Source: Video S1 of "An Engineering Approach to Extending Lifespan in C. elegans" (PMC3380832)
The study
The authors make transgenic Caenorhabditis elegans carrying one or several added genes, from the worm itself or from zebrafish, and compare their lifespan, cell physiology and general health with those of control worms.

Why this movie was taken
It is one of three movies used to compare the mobility of control and engineered worms at different ages. This one shows a control worm, labelled in the frame "Control 10 days old"; the paper counts age in days of adulthood. In the paper, control generally means worms carrying only unc-119(+) and the sod-3::mCherry reporter; the caption does not restate the genotype. The image is a single grey transmitted-light view, with no fluorescence shown, so no colour reports a marker; the red text is only a label. The paper gives no recording details for this movie: frame interval, duration, magnification and scale are not stated, and no clock or scale bar is visible in the frames supplied.

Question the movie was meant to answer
What are the posture and mobility of a control worm at this age?

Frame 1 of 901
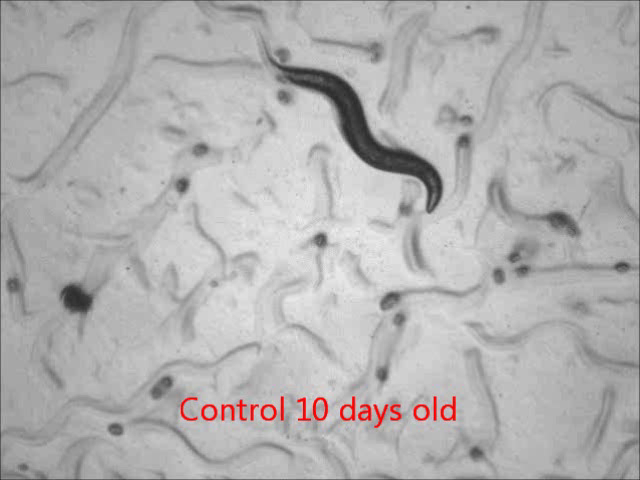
The system is an adult *C. elegans* crawling on its agar plate, a body driven by a simple neuromuscular circuit. Four strips of body-wall muscle run beneath the cuticle. Excitatory cholinergic motor neurons contract one side while GABAergic neurons relax the other, and stretch feedback passes each bend along the body. Internal pressure and the elastic cuticle restore shape, and bends travelling from head to tail push the worm forward. In other studies of ageing worms, muscle sarcomeres become disorganised, motor neuron output declines and crawling slows, so posture and movement report the combined health of nerve and muscle. This movie probes that capacity in a control worm at day 10 of adulthood, the baseline for the engineered strains.

Here the worm holds a smooth S-shaped posture with alternating dorsal and ventral bends, so its muscles are, or recently were, contracting in a coordinated pattern; one frame cannot show whether the wave is moving. The finely tapering end is the tail, although the thin line running on from it past the ovals could be a groove rather than body. The blunter, hooked end is probably the head. The body is uniformly opaque, probably because of intestinal granules and stored fat. Grooves around it record earlier crawling, though not when or by which worm. The scattered ovals are probably eggs or unfertilised oocytes.

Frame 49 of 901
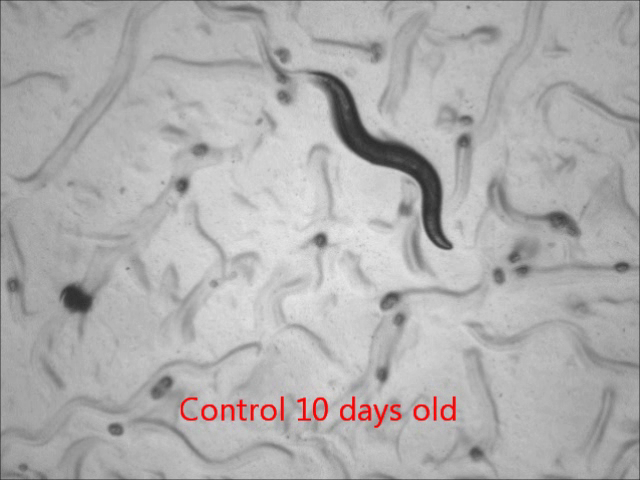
The worm is crawling forward, so at day 10 its motor circuit still generates a travelling bend. The blunt end leads and the tapering tail is drawn along behind, which supports the earlier guess that the hooked end is the head. The head advances and swings from curling toward one side to flexing toward the other, starting a new bend. The older bends shift only a little on the agar while the body slides through them, so they move tailward along the worm. The body advances by roughly seven-tenths to four-fifths of the distance the bends travel along it, so most of the wave becomes thrust, with some slip.

In other work, head motor neurons such as SMD and RMD set the head swing, and B-type cholinergic neurons sense the bend ahead and pass it back; that relay is probably working here. The worm has gained roughly one-sixth of a body length, but without a frame interval this cannot be read as a speed, or as age-related slowing.

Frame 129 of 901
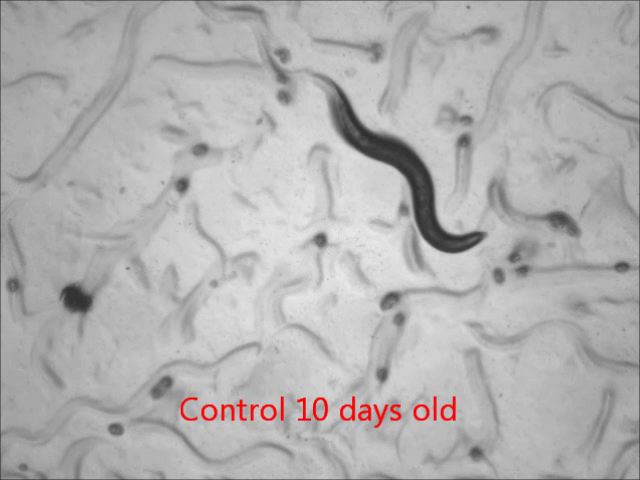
The worm keeps crawling forward, but more slowly per frame, as it turns the head flexion seen earlier into a full body bend. The neck now curves through the spot the nose occupied before, and the head has swept up beyond it, so muscle on the inside of this curve is probably contracting while the opposite side relaxes. The older bends behind stay nearly fixed on the agar as the tail is drawn forward, so the wave still gives thrust with little slip.

The head swing is not steady. The head advances and flexes, then nearly stalls while its tip dips slightly back the other way, and finally curls more strongly in the original direction. In other work, small head movements during foraging are superimposed on the slower locomotor bend, which could explain this hesitation. Total gain is about one-seventh of a body length, over more frames than the previous, slightly larger gain. A brief slowing is common in crawling worms, so it need not reflect age.

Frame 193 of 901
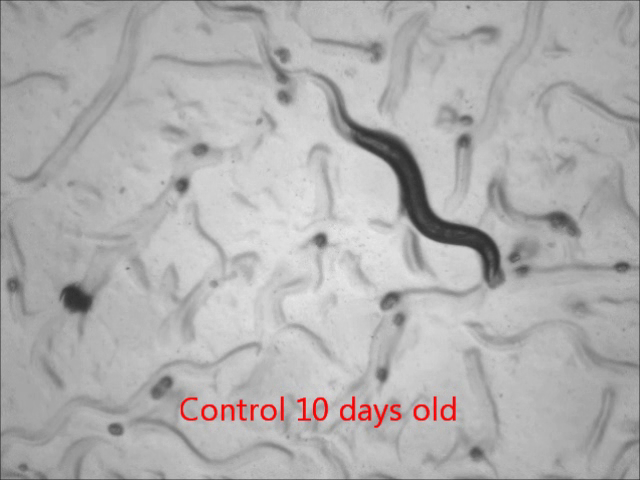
The worm reverses its head bend and keeps crawling forward, completing another half-cycle of the locomotor rhythm. The head swings from curling toward one side, through nearly straight, to a firm bend toward the other, so activity has probably switched from muscles on one side of the head and neck to their opponents. The hesitation seen earlier does not recur. The older bends remain nearly fixed on the agar while the body slides through them, so coordination between head and trunk holds over roughly another one-seventh of a body length.

The nose reaches and overlaps one of the oval bodies, probably an egg or oocyte. The head was already flexing that way before they met, so contact did not start the turn. In other work, nose touch triggers reversal mainly through the ASH and FLP sensory neurons, with OLQ helping to excite FLP (PMC3145979); no backing appears yet, though a light touch may be too weak to evoke it.

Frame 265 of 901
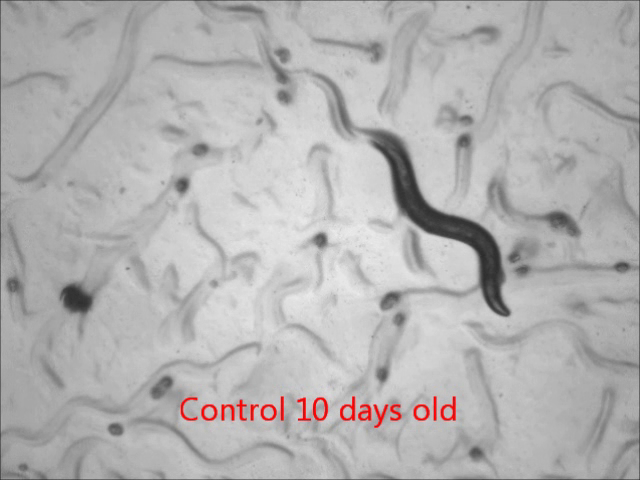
The worm keeps crawling forward and begins the next half-cycle of the rhythm. The head first deepens its existing flexion, with little advance for a short spell, then straightens and curls toward the opposite side, so drive has probably passed again to the opposing head and neck muscles. The nose gains roughly one-eighth of a body length. The trunk bends stay almost fixed on the agar and the tail is drawn along the same path, so head and trunk remain coupled.

The nose slides past the oval body, which now lies beside the neck, without backing up. Either the contact was too weak to trigger the avoidance circuit or the worm did not respond; this cannot show whether touch sensitivity has declined with age.

The tail leaves a fresh groove, showing that the body weight and surface film press a channel that resists sideways slip. Part of the thin line behind the worm in the previous frame was therefore probably this track rather than tail.

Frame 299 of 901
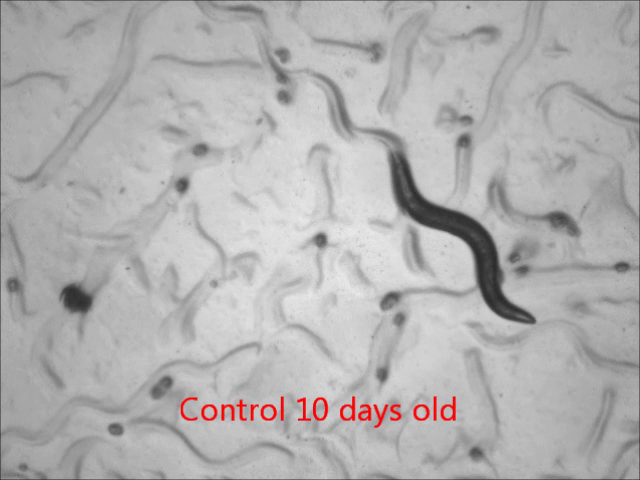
The worm carries its new head flexion back into the neck while crawling forward, so the half-cycle begun earlier is becoming a full body bend. The nose first curls further toward the new side. Its tip then straightens slightly as it advances, while the neck behind stays curved. Contraction is therefore probably passing from the foremost head muscles to those of the neck. In other work, stretch feedback through B-type motor neurons relays bends in this way. The slight uncurling of the tip could be the start of the next swing or a superimposed foraging movement.

The nose gains about one-tenth of a body length and keeps advancing to the end of the interval. The rear is drawn forward by a similar amount, at its briskest pace per frame since the first interval, lengthening the fresh groove. Trunk bends remain nearly fixed on the agar. The oval body stays beside the neck without any backing or turning away, so forward crawling persists through the encounter.

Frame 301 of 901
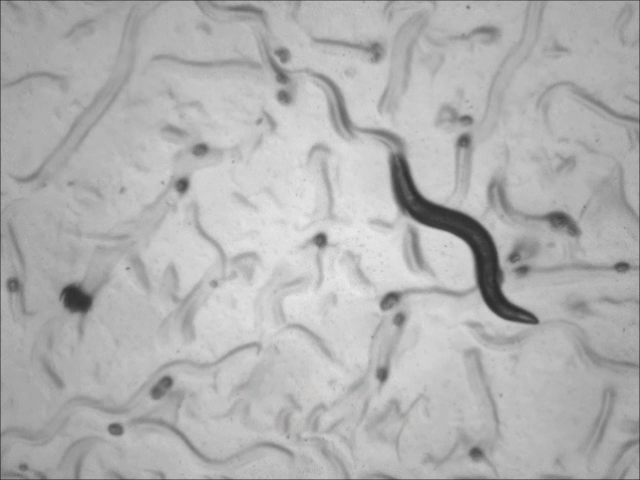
The worm does not visibly change its behaviour over these two frames. It holds the same forward-crawling posture, with the neck still curved and the nose tip slightly straightened. The nose gains only about one-hundredth of a body length, which is in keeping with the pace just before, and the trunk bends and tail stay essentially in place. This is too short a span to show a new phase of muscle activity, but it shows no backing or collapse of the bends. Head and neck muscles are probably still holding the current bend before the next swing.

The only large change is the loss of the text label, which is not a biological event. The agar it covered carries more grooves, probably from earlier crawling, though they cannot be assigned to this worm.

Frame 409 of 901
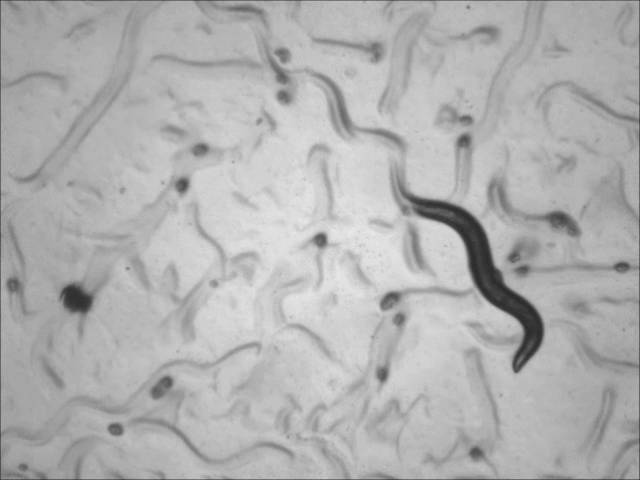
The worm completes another half-cycle while crawling forward, passing drive from one side of its head and neck muscles to the other. The nose first curls a little further toward the existing side, then hooks the opposite way, and the bend deepens and spreads into the neck. The slight uncurling noted earlier was therefore probably a superimposed foraging movement rather than the start of this swing.

The nose gains about one-fifth of a body length, and the tail advances by a similar amount along the same curve, leaving its groove behind. The older bends stay almost fixed on the agar, so head rhythm, trunk wave and thrust remain coupled at this age. The oval body also stays in place as the worm slides past, now lying nearer mid-body; a vulval bulge would have travelled with the worm.

The head is paler along its axis, probably where the clearer pharynx lies ahead of the granule-rich intestine, supporting its identity as the head.

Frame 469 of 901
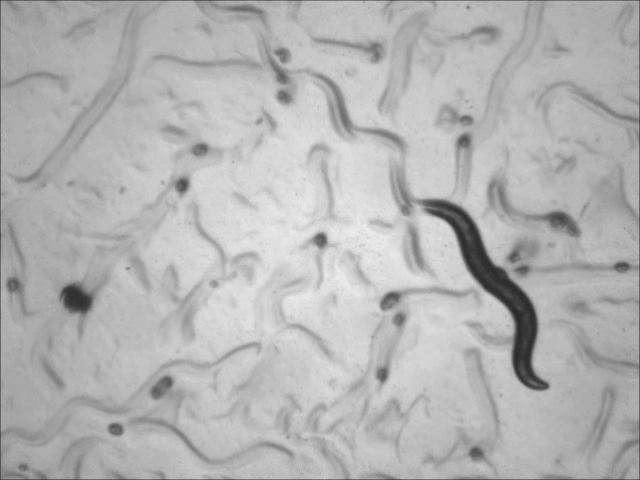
The worm runs through another half-cycle of its forward rhythm, reversing the head hook seen in the last frame. The nose is slow at first while the hook opens. The tip then bends the opposite way and advances faster as the flexion deepens, so drive has probably passed to the opposing head muscles. The new bend is still confined to the foremost part of the body, with no sign yet of its relay into the neck and trunk.

The nose gains roughly one-seventh of a body length, but the tail is drawn forward by only about one-twelfth, partly because the front of the worm straightens as the hook opens. The bend just behind the head becomes shallower, and mid-body bends also flatten, shifting sideways by up to about one-third of a body width. The trunk begins to nudge the oval body beside it toward the neighbouring ovals. The bends pass back along the body almost twice as far as the rear advances, so some muscle work goes into reshaping and slip rather than transport. No reversal or collapse of the wave appears, so coordination persists in this day-10 animal.

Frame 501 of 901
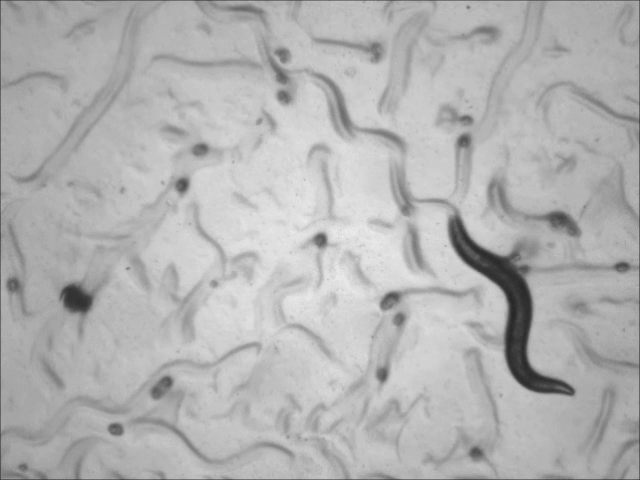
The worm now relays its newest head flexion back into the neck and speeds up sharply as it crawls forward. The small hook at the nose becomes a broad bend, with the head extending in line beyond it, so contraction on the inside of this curve has probably spread from the foremost muscles into the neck. By the end the tip turns very slightly the opposite way, which could be the start of the next swing or a foraging movement.

The nose gains about one-tenth of a body length at a fairly even pace. The rear starts slowly, then accelerates about fourfold per frame, making up its earlier lag. Mid-body curvature deepens and the trunk shifts sideways by up to half a body width, sweeping the oval beside it against the neighbouring ovals. Only about half of the wave's travel becomes forward progress, so the bends slip as they are remodelled. In other work, stimulating the posterior touch neurons PLM makes worms speed up (PMC8827482); contact with the ovals could contribute, but the movie cannot separate this from a spontaneous rise in forward drive.

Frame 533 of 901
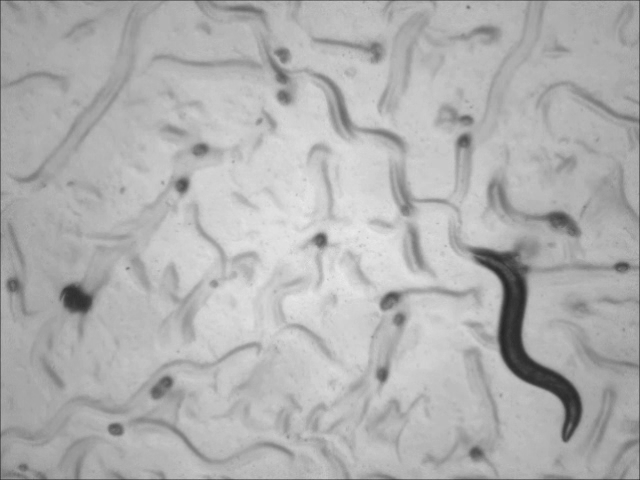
The worm makes its fastest forward run so far, switching head drive to the opposite side and completing most of another half-cycle. The very slight tip turn at the end of the last note was therefore probably the start of this swing, rather than a separate foraging movement. The nose is already advancing at the outset, sweeps across at its greatest speed in the first half, then slows as the bend deepens. By the end the curve has broadened behind the nose, so contraction has probably begun passing from the foremost head muscles toward the neck.

This is a whole-body burst, not only a quick head swing. The rear peaks at over three times the worm's earlier average advance per frame, then falls back toward it by the end. The neck bend reverses about 50 frames after its last reversal, against about 100 for earlier ones, so the rhythm briefly runs about twice as fast. The nose gains about one-fifth of a body length and the tail slightly less, leaving a fresh groove. Nearly all of the wave's travel becomes thrust. Nerve and muscle at day 10 can therefore still run well above the pace shown before, with no backing.

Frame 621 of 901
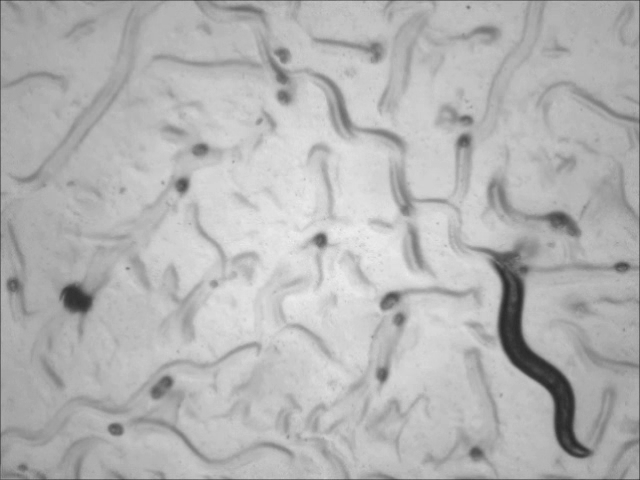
The worm drops from its fast run into a near-pause, then makes another head reversal and creeps forward again. It first decelerates while extending its head with the existing flexion held. For about 40 frames in the first half the body hardly advances, yet the nose tip turns slightly one way, back and out again. These are probably foraging movements superimposed on a halted locomotor wave, so head muscles stay active while the trunk waits. Only then does the head straighten and hook toward the opposite side, so drive has probably passed to the opposing muscles. The new bend is confined to the foremost body and has not yet spread into the neck.

The nose gains only about one-tenth of a body length, and the tail a similar distance. The bends move little along the body and nearly all of that movement becomes progress, so the low gain reflects a slower wave rather than thrust lost to slip. Reduced command drive to the forward motor neurons, such as from AVB, could explain this, but the movie cannot test it. Since this worm moved much faster just before, the slow spell is not by itself evidence of age-related weakness.

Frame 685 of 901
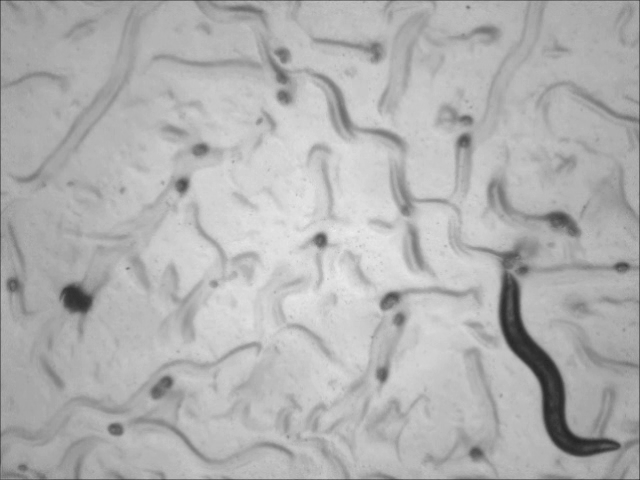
The worm relays its newest head hook back into the neck while still crawling forward, then its trunk nearly stops again. The small hook has become a broad, nearly right-angled neck bend with the head extended beyond it, so contraction on the inside of the curve has probably spread rearward from the foremost muscles. Midway, the tip curls further in the same direction, dips slightly the other way, and lifts again while the neck stays bent. These small alternations are probably foraging movements superimposed on the slower bend.

The nose gains about one-eighth of a body length, more quickly in the first half than in the second. The rear is drawn past the cluster of ovals by roughly one-tenth, leaving its groove behind, but almost all of this comes in the first half; afterwards it hardly advances while the head still creeps and probes. The neck and mid-body also shift toward the outside of the new bend by up to about two-fifths of a body width, and the trunk curve flattens. Some muscle work is therefore reshaping the body sideways, although coordination holds. The slow spell continues, but without backing or collapse of the wave.

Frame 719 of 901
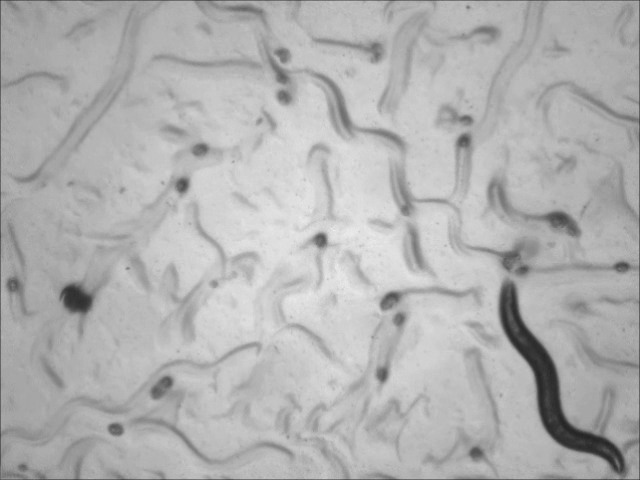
The worm switches its head drive to the opposite side and starts the next half-cycle while still crawling forward. The nose holds only briefly, swings quickly across and hooks the other way, then slows in the last third with the hook held. Contraction has probably passed to the opposing head muscles but has not yet spread clearly into the neck, where the previous bend persists, now slightly opened.

The nose moves about one-tenth of a body length, mostly sideways, whereas the rear draws away from the ovals by only about one-twentieth. The trunk just behind the neck also shifts inward and flattens, so much of this movement reshapes the front rather than transporting the worm. The rear nevertheless starts almost still and picks up pace through the interval, just as the nose slows. The trunk is therefore probably resuming its advance after the head switch, rather than the whole animal stalling. There is no backing, and the rhythm still alternates.

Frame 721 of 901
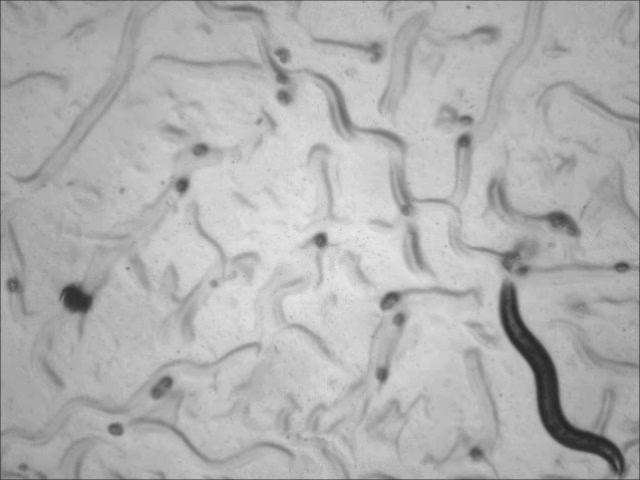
The worm does not visibly change its posture over these two frames. It holds the newest head hook, with the neck still carrying the previous bend in slightly opened form, and the rear end stays at nearly the same distance from the ovals. So short a span cannot separate a true pause from crawling at the pace just reached.

The retained curves do not show whether muscle is actively contracting. Head and neck muscles are probably holding tension on the inside of the hook, while friction with the agar and its grooves could help keep the trunk in shape. The hook has not yet spread into the neck, and neither backing nor collapse of the wave appears, so this hold says nothing new about age-related decline.

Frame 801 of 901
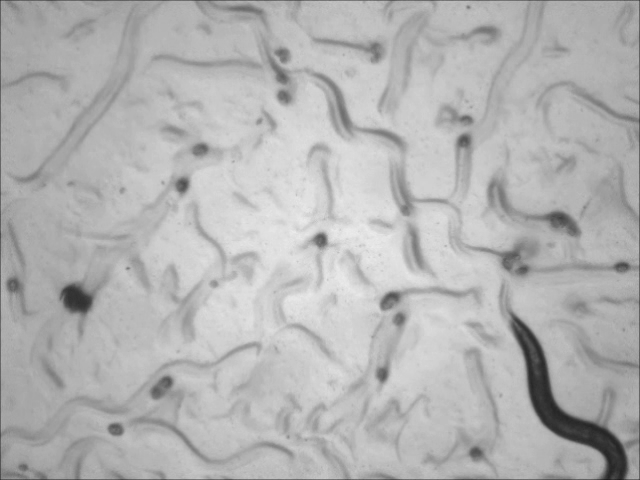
The worm crawls forward at close to its usual pace again and relays its newest head hook into the neck. The small hook has become a broad, deep bend in thicker body behind the head, so contraction on the inside of the curve has probably spread rearward from the foremost muscles. The slow spell was therefore a lull within a continuing rhythm, not a failure of the wave.

The rear is drawn steadily away from the ovals by roughly one-seventh of a body length, leaving a fresh groove behind the tapering tail. The trunk does not follow its old path exactly: its bends flatten and shift sideways by up to about two-fifths of a body width, so part of the muscle work is lost to reshaping or slip. The continued tail advance shows no backing.

The head has crawled out of the imaged area early in the interval, so nose position, foraging movements and the next head swing can no longer be judged. From here only the trunk and tail report the rhythm, which remains coordinated at day 10.

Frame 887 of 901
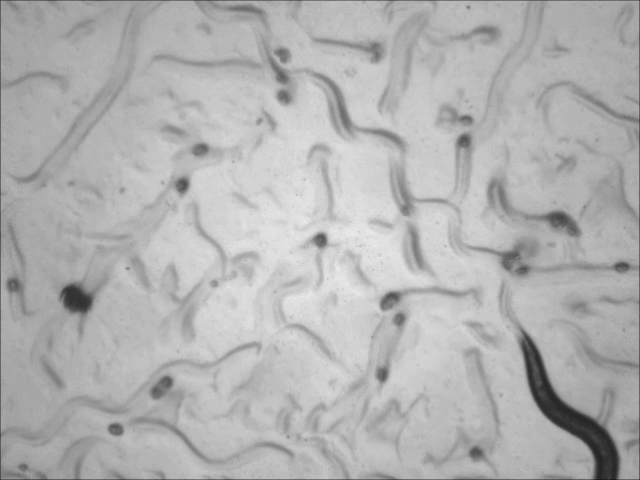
The worm slows again, almost stops, and then picks up. The tail gains about one-eleventh of a body length, roughly three-fifths of the previous gain over a similar number of frames. Most of the shortfall falls in a brief near-pause before the middle of the interval; afterwards the tail moves steadily again and regains much of its former pace. It never backs, and more groove is exposed behind its tapering tip, so the forward motor pattern is probably briefly weak rather than switched off.

The trunk also straightens as it advances. The bend nearest the edge of view opens and shifts inward by roughly one-third of a body width, and the S-curve behind it becomes shallower. Part of the movement therefore reshapes the body sideways instead of following the old path. Contraction on the inside of these bends has probably eased, letting internal pressure and the elastic cuticle straighten the body, though pull from the unseen front could do the same.

Such slow spells have come and gone before in this worm, so this one alone does not show age-related decline.

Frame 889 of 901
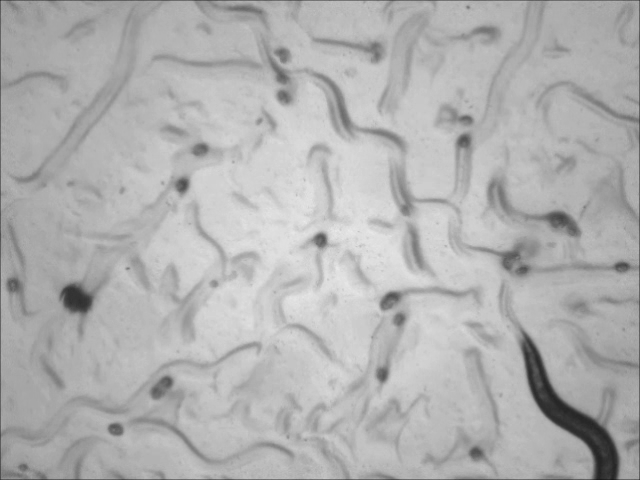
The worm does not visibly change its posture or position over these two frames. The tapering tail stays at the same place in its groove, and the visible trunk keeps the shallower S-curve it had just reached, so neither the slow advance nor the straightening described in the last note can be followed further here.

So short a span cannot separate a true pause from slow crawling. The retained curve does not show that muscle is contracting either: low, steady muscle tone probably combines with body stiffness and the grip of the agar groove to hold it. The tail shows no backing, but the head is still out of view and could be swinging without moving the rear. The hold therefore adds nothing about age-related decline.

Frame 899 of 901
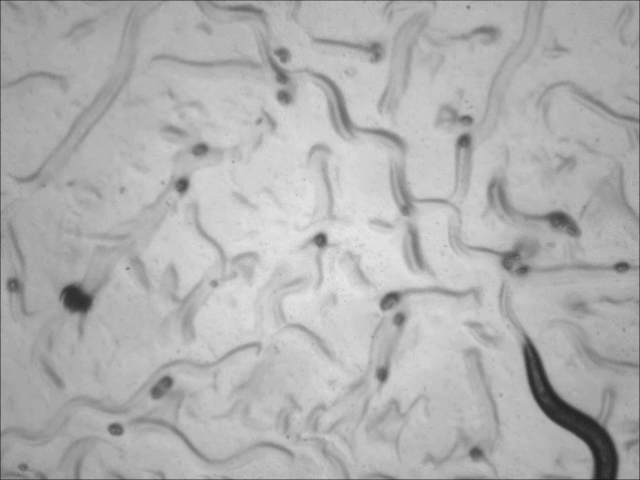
The worm is still creeping forward, so the hold in the last note was probably just too short to reveal its motion, and the slow spell has not become a lasting stop. The tapering tail is drawn a little farther along its groove, gradually and without backing, by roughly one-fiftieth of a body length. Per frame this is at least as fast as the preceding slow stretch, though so small a gain cannot establish a recovery of speed.

The visible trunk keeps nearly the same shallow S-curve while the body slides through it, so this movement is mostly transport along the existing path rather than the sideways straightening seen earlier. Bends are probably still passing tailward, with muscle on alternate sides contracting and relaxing. The rear could also be pulled by the front of the worm, which remains out of view. Near the end of the recording, this day-10 control animal retains slow but coordinated forward movement.

